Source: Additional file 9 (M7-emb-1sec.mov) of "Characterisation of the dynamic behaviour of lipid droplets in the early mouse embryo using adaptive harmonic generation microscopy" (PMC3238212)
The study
The authors built a harmonic generation microscope with adaptive optics, which images living embryos without added labels, and use it to follow lipid droplets in early mouse embryos (CD1 x CD1 crosses) and test what affects their behaviour.

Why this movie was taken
Rapid directional movement of lipid droplets, up to 2.5 µm/s, had been reported for a few droplets in a human hepatoma cell line. Recordings at intervals of minutes could miss such movement, so embryos were also imaged at a single optical plane every 1 s. This file shows one compacted morula, with no inhibitor mentioned. The single greyscale channel is third harmonic generation (THG), which arises at interfaces and local optical inhomogeneities; the caption identifies the high-contrast bodies as lipid droplets. The opening frame is a text card, not data. The clock at bottom right is in seconds and reads 59 sec in the last frame. Scale bar 20 µm.

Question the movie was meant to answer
How do lipid droplets in the morula behave from second to second, in position and in appearance?

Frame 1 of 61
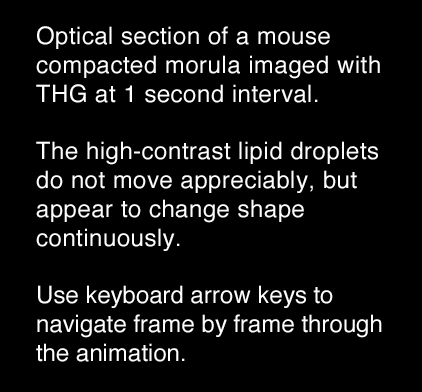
The compacted mouse morula is a ball of roughly 8 to 32 blastomeres that have flattened against one another through E-cadherin adhesion and cortical actomyosin tension, inside the zona pellucida. Each blastomere carries lipid droplets inherited from the egg: cores of neutral lipid, mainly triacylglycerol, wrapped in a phospholipid monolayer with coat proteins such as perilipins. In other cells, droplets store fuel and membrane precursors, exchange lipid with the ER and mitochondria, and can be hauled along microtubules by dynein and kinesin in short, fast runs. Unlabelled droplets stand out in THG because their lipid differs optically from the watery cytoplasm around them.

The experiment asks whether such runs occur here. A droplet moving at 2.5 µm/s would jump 2.5 µm between one-second frames, whereas a droplet that is tethered or crowded in by cytoskeleton and organelles should only jitter in place.

This frame is a title card, so it gives no evidence yet of the embryo's state. The authors state that droplets barely move but appear to change shape continuously. That remains to be checked, because in a single optical plane a droplet tilting, shifting slightly in depth or touching a neighbour could look like one that is deforming.

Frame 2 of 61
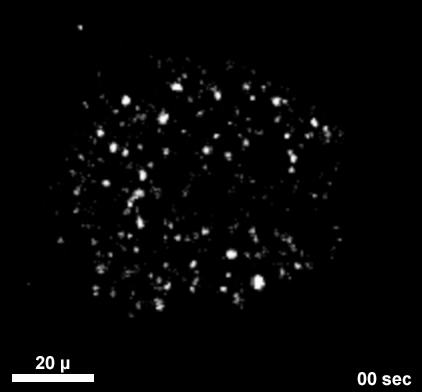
The morula's blastomeres carry many separate lipid droplets in this plane, spread through a section about 65–70 µm across. This is the first view of the embryo, so it sets the starting arrangement and says nothing yet about motion. The brightest bodies appear roughly 1–3 µm wide, amid many fainter specks that are probably smaller droplets or droplets partly out of focus. A 2.5 µm/s run would therefore carry most droplets more than their own width between frames.

Droplets are sparse in parts of the interior. Nuclei could exclude them there, but gaps of this size, up to about 14 µm, would also be left by chance, and neither nuclei nor cell borders are resolved.

Some bodies sit in chains or pairs. In other work on mouse eggs and embryos, droplets sit together in aggregates more often than random placement predicts (PMC4920167), so many of the larger bodies here may be clusters. Surface tension should keep an isolated droplet this small nearly round, which makes elongated or lobed outlines easier to explain as clustering than as one misshapen drop.

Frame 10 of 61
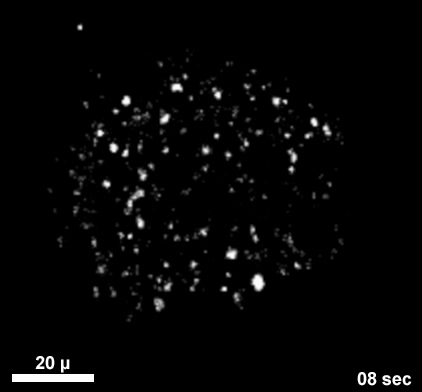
The morula's larger droplets are being held almost in place. Over these 8 s nearly every bright droplet keeps its position to within about 0.4 µm, and the curved chain of droplets and its neighbours keep their arrangement. Much of even that small shift is imaging jitter, because a speck lying outside the embryo jitters equally from one second to the next. A sustained 2.5 µm/s run would have covered 20 µm, and none of the bright droplets makes one. No fainter speck makes a clear run of four seconds or more at such speeds either, although shorter or dimmer runs could be missed.

A 2 µm sphere diffusing freely in water would wander roughly 3 µm in this time, so the droplets are probably restrained by viscous cytoplasm, cytoskeletal mesh or contacts with the ER and other organelles.

The droplet just above the chain looks compact in one second and notched in the next, but averaged over a few seconds it keeps the same size and brightness. Flicker of this kind is no larger than that of the speck outside, so it gives no evidence yet that the lipid deforms or that droplets jostle one another.

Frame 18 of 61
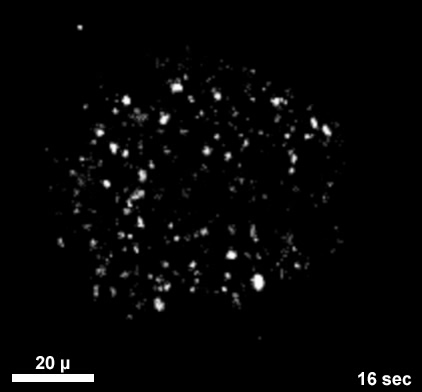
The morula's larger droplets remain restrained: in another 8 s nearly all shift by less than about 0.4 µm, little more than the imaging jitter, and neighbours keep their spacing. A few have now moved 0.2–0.3 µm and stayed there, which looks more like slow creep than shaking about a fixed point. Motors could be pulling on them, but no pull becomes a run.

Some bodies change lastingly in brightness. A small droplet between the central droplets and the curved chain is compact at 8 s, dimmer and irregular by 11 s, and still faint at 16 s, in the same place. A droplet at the embryo's edge does the opposite and brightens by about a quarter. The chain's lower end also begins to strengthen. Such opposite trends in one plane fit droplets moving or turning slightly in depth, some leaving focus and others entering it. Lipolysis in a few seconds is unlikely, and no neighbour of the fading droplet visibly enlarges as fusion would predict.

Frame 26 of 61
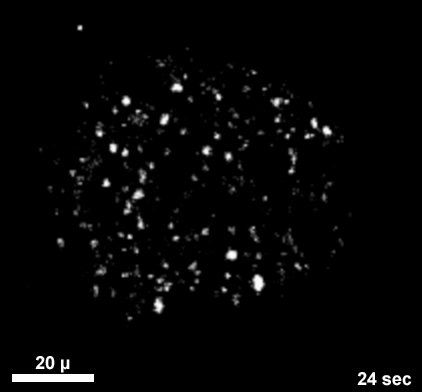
The curved chain begins to come apart. Its upper and lower segments were joined by a continuous bridge, and by 24 s the signal between them has fallen to about half its opening level. The upper segment fills out over the same seconds while the chain's middle member weakens and its lower end stays stronger than before. The body just above the chain dims steadily from about 16 s and looks split, whereas a clump at the opposite margin brightens and becomes more compact.

A lone lipid drop this size should round up in well under a second, so slow changes like these suggest clusters of touching droplets rearranging, tilting or moving through the plane. Neither fusion nor fission is convincing, because lipid cannot be followed from one body to another in a single plane.

The larger droplets still make no run, and most move less than about 0.4 µm in this interval. Equal small shifts in successive intervals do not show that they are caged, because free but very slow diffusion would give the same. A few continue to creep from where they began. What slows them, probably viscous cytoplasm, cytoskeleton and neighbouring organelles, is not visible.

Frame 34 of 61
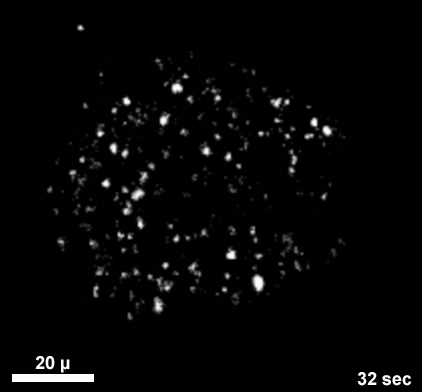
The morula's large droplets stay almost in place through 32 s: the brightest typically shift by 0.1–0.2 µm from 24 s, close to the imaging jitter, with no run among them. They are not all stationary, however. A few have crept 0.4–0.7 µm from their starting points in a steady direction, at about 0.02 µm/s, roughly a hundred times slower than the reported runs. Slow cytoplasmic flow, weak motor pulling or displacement by neighbouring organelles could each produce this.

The gap that opened in the curved chain persists. The segments seem bridged for a moment at 27 s, but that change is within second-to-second noise, and averaged over a few seconds they remain apart. A small droplet beside the upper segment has been strengthening and is clear from 28 s onward, without any neighbour vanishing, which suggests slight movement in depth rather than budding.

The speck outside the blastomeres also varies in outline from second to second, about as much as droplets of similar brightness do. Rapid reshaping therefore cannot be credited to the droplets, whereas changes that last many seconds can.

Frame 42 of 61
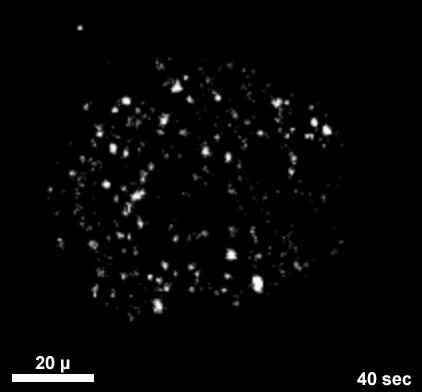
Some droplet bodies are slowly changing form while holding their places. One near the embryo's margin, which began as a broad bar, has been narrowing on one side and is clearly triangular by 36–40 s. Surface tension should round a free lipid drop far faster than that, so this is probably a cluster, or a large droplet with a small neighbour pressed against it, that has turned or shifted. Towards 40 s a second bright droplet, deeper on the opposite side, starts to show a faint lobe.

The curved chain stays divided. Its lower segment is stronger than it was early on, and the body just above the chain has dropped to about half its opening signal. Flicker of the upper segment between compact and stretched is within imaging noise.

No droplet makes a directed run, and most of the brightest stay within about 0.3 µm of their 32 s positions. The speck outside the blastomeres has drifted about 0.25 µm since the start, the same way and about as far as the typical droplet. That shared part is therefore movement of the sample, while the larger creep of a few droplets belongs to the embryo.

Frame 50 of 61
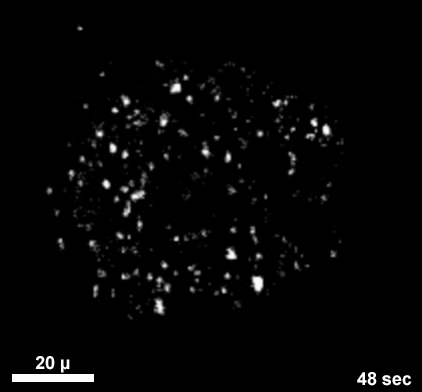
Two of the morula's bright bodies keep their new outlines rather than switching back. The one near the margin stays triangular when several seconds are averaged, although single seconds look more compact. The bright droplet on the embryo's far side has gained a small lobe, distinct by about 44 s and separated by a notch at 47–48 s. A small droplet coming into focus against the larger one would explain this, whereas a single drop should not hold such a shape against surface tension.

Brightness drifts in both directions. A droplet in the upper interior starts to dim from about 40 s while creeping a further 0.3 µm, and the bodies just above and below the chain continue to fade. A faint smear near the margin sharpens into a compact spot by 48 s without any neighbour visibly disappearing. Because some bodies dim while others brighten, whole-embryo drift in depth is an unlikely cause, and separate shifts in depth are more likely. Fusion or fission is still not shown.

Most large droplets otherwise lie within about 0.4 µm of their 40 s positions, and none makes a directed run.

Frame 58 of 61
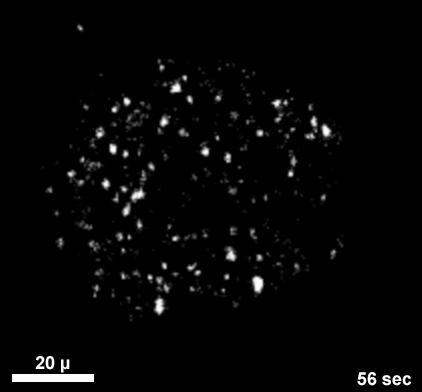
The morula's large droplets remain restrained through 56 s: most of the brightest lie within about 0.3 µm of their 48 s positions, and none makes a directed run. In other work, mouse blastomeres lack centrioles until about the 64-cell stage, although most 8-cell embryos still show one microtubule-organising centre near the nucleus in interphase (PMC6811537). Long tracks for motors might therefore be few, but microtubules are not visible here.

The slow changes continue in the same directions. The body just above the chain has lost most of its signal and the one below it keeps shrinking, while the margin clump and the small droplet beside the chain stay bright. The lobe on the large far-side droplet persists. It looks rounder at 51 s and peaked again at 52 s, but a one-second change like that is no larger than the imaging noise. The same holds for the chain's upper segment, which seems to become one mass at 51 s and two lobes at 53 s.

These lasting changes fit clustered droplets slowly rearranging or moving in depth, and no merging of lipid cores is shown. Runs along the depth of the embryo would not be seen in one plane.

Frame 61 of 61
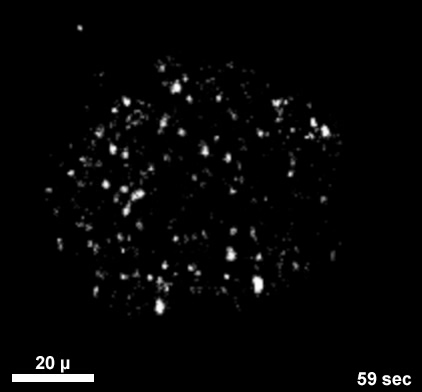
The morula's large droplets stay in place to the end of the recording at 59 s. In these last 3 s the brightest typically shift by about 0.1 µm, no more than the imaging jitter, and none starts a run, although one at 2.5 µm/s would have covered over 7 µm.

Three seconds is too short to show real remodelling here. In the curved chain, the upper segment looks smooth at 58 s and faintly lobed at 59 s, and the lower one seems to extend a thin neck toward it, but both changes are within second-to-second noise and do not show lipid flowing across. A droplet in the upper interior is dimmer from 58 s, the latest step in a decline that began near 40 s while it crept almost 1 µm. It has probably been tilting or slipping out of the plane.

The droplets therefore creep rather than travel. Their fast flicker cannot be told from imaging noise, whereas several bodies have changed outline or brightness lastingly over tens of seconds. Whether any single droplet's lipid deforms remains unresolved, as do very brief runs or runs along depth.

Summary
The blastomeres of this compacted morula hold their larger lipid droplets nearly in place for the whole minute. After removing a sample drift of about 0.3 µm, which the speck outside shares approximately, most end within 0.3 µm of where they began. About a quarter of the bodies followed creep 0.4–0.9 µm, several of them steadily in one direction at about 0.02 µm/s. Their spread keeps growing with time instead of levelling off, so the droplets look strongly slowed rather than locked in fixed cages: they wander hundreds of times more slowly than such spheres would diffuse in water. Viscous cytoplasm, cytoskeleton and organelle contacts probably restrain them, although none of these is visible.

Appearance changes on two time scales. From one second to the next, outlines flicker, but no more than the speck outside does. Over tens of seconds some bodies change lastingly. The curved chain starts continuous and is split into upper and lower segments by about 24 s. A body near the margin becomes triangular, a second bright droplet gains a lobe from about 40 s, and the body just above the chain loses most of its signal. Other bodies brighten, so a general loss of focus is not the cause. No convincing fusion or fission appears.

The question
The movie answers the question partly. For position the answer is clear for bright droplets in this plane: frames 10, 34, 50 and 61 show the same droplets within about a micrometre of the same places, whereas a run at 2.5 µm/s would move one 2.5 µm per frame. Fainter specks show no clear run of four seconds or longer, although briefer or dimmer runs, and runs along depth, could be missed.

For appearance, continuous reshaping from second to second is not shown, because that flicker matches imaging noise. Slower change is shown, as in the chain (compare frames 2–16 with 28–61), the triangular body (frame 2 against 42) and the lobed droplet (frame 26 against 50). Clusters of touching droplets that rearrange or shift in depth would explain it. The same study's recording at 10-minute intervals resolves such bodies into clusters of small droplets that rearrange while staying together. Whether the lipid of any single droplet deforms is unresolved.

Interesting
A few droplets creep while close neighbours hardly move, and the pattern fits neither rotation nor uniform stretching of the embryo. This could be local cytoplasmic flow, weak motor pulling, or stirring by other organelles; in a fungus about 95% of lipid droplets and peroxisomes move diffusively, driven by ATP-dependent microtubule traffic (PMC4895713). By the authors' captions, droplets keep moving in embryos treated with cytochalasin or nocodazole, so neither filament system alone may be essential. Confidence is high for the creep, low for its cause; tracking at this rate with each inhibitor and with ATP depletion would test it.

Members of the chain and nearby bodies change brightness in opposite directions within a few micrometres. They may belong to clusters that tilt or roll through the plane. Confidence is high for the trends, moderate for the explanation; fast three-dimensional imaging with ER and droplet-coat labels would test whether they move together.

Parts of the interior stay poor in droplets throughout. Nuclei may exclude droplets there, as the study's nucleolus recording shows around a nucleus, but gaps no wider than these would arise by chance. Confidence in a nuclear cause is low; a DNA stain and a z-stack would decide.

